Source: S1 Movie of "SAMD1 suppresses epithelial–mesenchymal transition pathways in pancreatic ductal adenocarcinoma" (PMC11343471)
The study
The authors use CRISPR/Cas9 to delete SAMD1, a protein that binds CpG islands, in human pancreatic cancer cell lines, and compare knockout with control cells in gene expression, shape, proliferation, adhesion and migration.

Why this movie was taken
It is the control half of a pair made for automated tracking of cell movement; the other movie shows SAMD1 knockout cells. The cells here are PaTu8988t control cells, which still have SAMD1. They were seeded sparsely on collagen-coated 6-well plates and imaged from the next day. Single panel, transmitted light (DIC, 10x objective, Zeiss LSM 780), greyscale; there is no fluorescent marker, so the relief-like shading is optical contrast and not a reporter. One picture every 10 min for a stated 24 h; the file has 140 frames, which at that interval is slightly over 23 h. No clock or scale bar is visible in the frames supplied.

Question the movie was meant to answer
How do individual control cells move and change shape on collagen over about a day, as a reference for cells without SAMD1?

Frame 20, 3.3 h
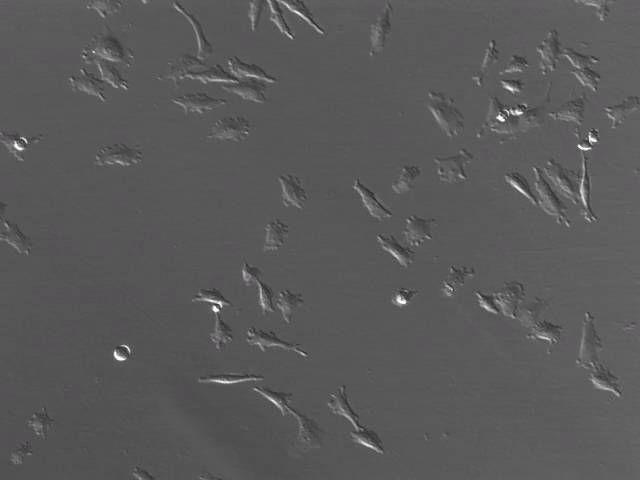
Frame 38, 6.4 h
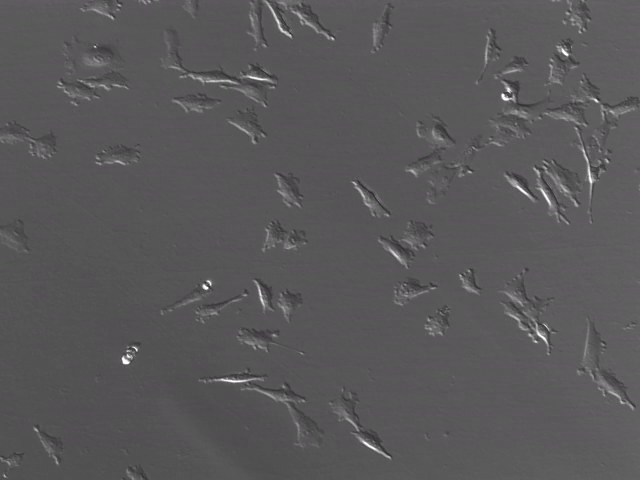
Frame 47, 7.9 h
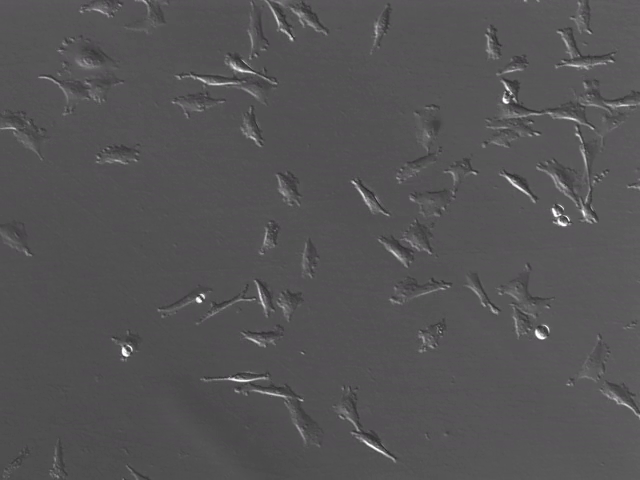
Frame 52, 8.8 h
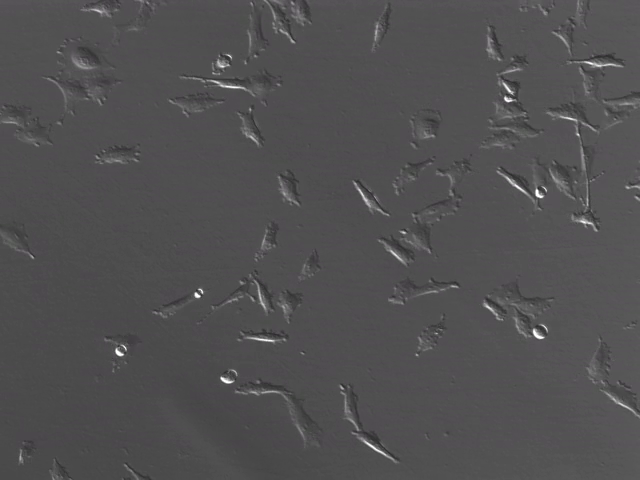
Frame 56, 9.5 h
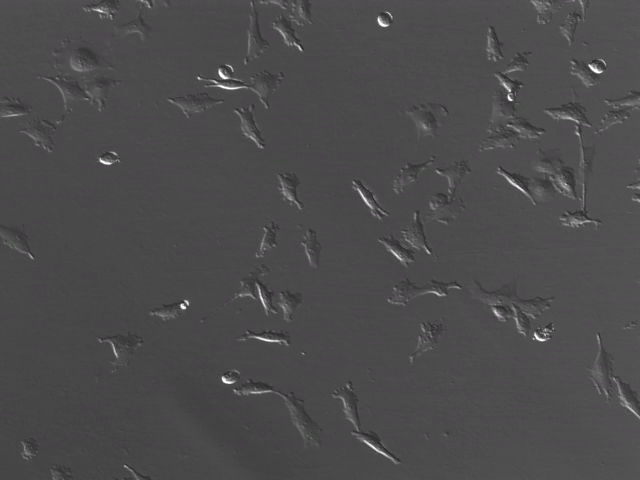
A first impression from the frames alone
A very long mitotic rounding may have left one non-dividing cell instead of two daughters. The frames show a flat cell round up, stay spherical for over 3 h, become lobed at 6.0 h and look like two bodies at 6.4 h. It is then one flat cell beside one refractile body. From 9.5 h I cannot resolve two cells. By about 15 h the site holds one elongated, slightly L-shaped cell. It stays nearly in place and does not round up again through 24 h, about 17 h after exit, while many other cells divide. Known: prolonged mitosis can end in furrow regression and a binucleate cell, or in arrested daughters (mitotic-timer response). Inference: failed cytokinesis, sister refusion or post-mitotic arrest. Two overlapping daughters, or one lost daughter, remain possible. 17 h may also be shorter than one cycle.

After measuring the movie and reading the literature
Slow cell division still produced two cells
One pancreatic cancer cell that stayed round for about three hours before dividing did make two daughter cells; one spread about 2.7 hours late against its sister, so the pair looked like a single cell for a while.

What cannot be tested comes first. There is no DNA or membrane marker, so nuclear number and abscission are unknown; the cause of the long mitosis is not visible; and 17 h is too short to show arrest. Everything here concerns one cell.

The first reader saw that cell stay round for hours, split, and apparently end as one non-dividing cell. The first half is right. It rounds at frame 17 and remains a sphere through frame 35, about 3.2 h. In 26 other control divisions scored by eye the sphere lasted a median of about 5.5 frames, range 3-11, so 0 of 26 matched it. It is a doublet at frame 37.

The second half is wrong. One daughter spreads within an hour; the other stays a small sphere until frame 52 and flattens at 53. At frames 54-62 the pair shares one outline. A boundary between two bodies is visible by eye at frames 64-72, and from about frame 88 an upper spindle-shaped cell and a lower flat cell are plain. A shape test run afterwards splits the site in 11 of 11 sampled frames from 98 to 140 but in 0 of 15 from 54 to 94, so the earlier separation rests on eye. A thin link remains at frame 140. No other cell arrives in any frame from 73 to 140.

Late spreading of one daughter occurs in 4 other divisions of this movie. Three end as two visible cells, one of them after a normal 5-frame round phase; the fourth could not be resolved among neighbours. A merged sheet that later parts is clear in only one, the edge division. Overlap is therefore the best reading of frames 54-62, but brief furrow reopening is not excluded.

Neither daughter divides in 17.3 h. A daughter of the edge division also went nearly 23 h without dividing, and the paper's growth curve read by eye suggests doubling near 27 h, so no arrest is implied.

The knockout movie has 3 cells round for 12 or more frames; one fragments. With one movie per genotype no comparison is made.

The paper uses the movies only for migration speed; the other material opened does not mention divisions. The nearest opened paper reports unequal daughter respreading in Ras-transformed cells (PMC7614879); long mitoses and timer arrest are also known (PMC7018727; PMC12550545). Nothing is left as new.

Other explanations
(1) Permanent failed cytokinesis or sister refusion into one binucleate cell: contradicted by two bodies in 11 of 11 sampled frames from 98; about 0.02. A thin link persists to frame 140, so complete abscission is not shown.
(2) Brief furrow reopening after frame 53 and later re-separation: not excluded, as frames 54-62 show no boundary and the neck test is negative to frame 94; about 0.05.
(3) Loss of one daughter: the refractile daughter flattens in place at frame 53 with no debris; below 0.01.
(4) Immigrant cell: no arrival in frames 36-60 and 73-140 or in sampled frames between; below 0.01.
(5) Arrest of both daughters by the mitotic timer (compatible with the best explanation): untestable. A daughter of the edge division went nearly 23 h without dividing (1 cell, its sister not told apart at frames 42-54), and Fig 1E read by eye, about 12-fold from day 1 to 5, gives a doubling time near 27 h.

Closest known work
Nearest: PMC7614879 (opened at passages). Oncogenic HRas-V12 in MCF10A makes daughters respread unequally (37% of divisions with area ratio 2 or more; 97.5% of controls below 2), resolving in the next interphase. Same: one daughter spreads late, then evens out. Differs: HRas in MCF10A, no prolonged mitosis; KRAS status of PaTu8988t is from general knowledge, not checked.
PMC12550545 (opened at passages): mitosis over 150 min causes p53-dependent arrest in RPE1 even after successful segregation. Same: a long mitosis ending in two daughters. Differs: long follow-up and p53-proficient cells.
PMC7018727 (opened at passages): delayed, heterogeneous mitoses in untreated ovarian cancer cultures. Same: spontaneous delay. Differs: tumour type, histone marker.
PMC11090133 (abstract only): late cytokinetic regression giving binucleate hepatocytes, the outcome proposed but not seen here.
Left as new: nothing beyond one example in this line.

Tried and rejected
Single-cell reading: rejected. My first wording that the merged look is a general consequence of late spreading: narrowed, since it is clear in 1 of 4 comparison divisions and a second stayed unresolved. Automatic template tracking mixed mitotic cells with debris and late round daughters, so durations were taken by eye. Whole-field masks merge touching cells and were not used as a growth rate. The cell that rounds at lower left at frame 138 was suspected to be the edge division's daughter; tracking showed a neighbour. Search for mitotic timing or p53 status in PaTu8988t found nothing on that line.

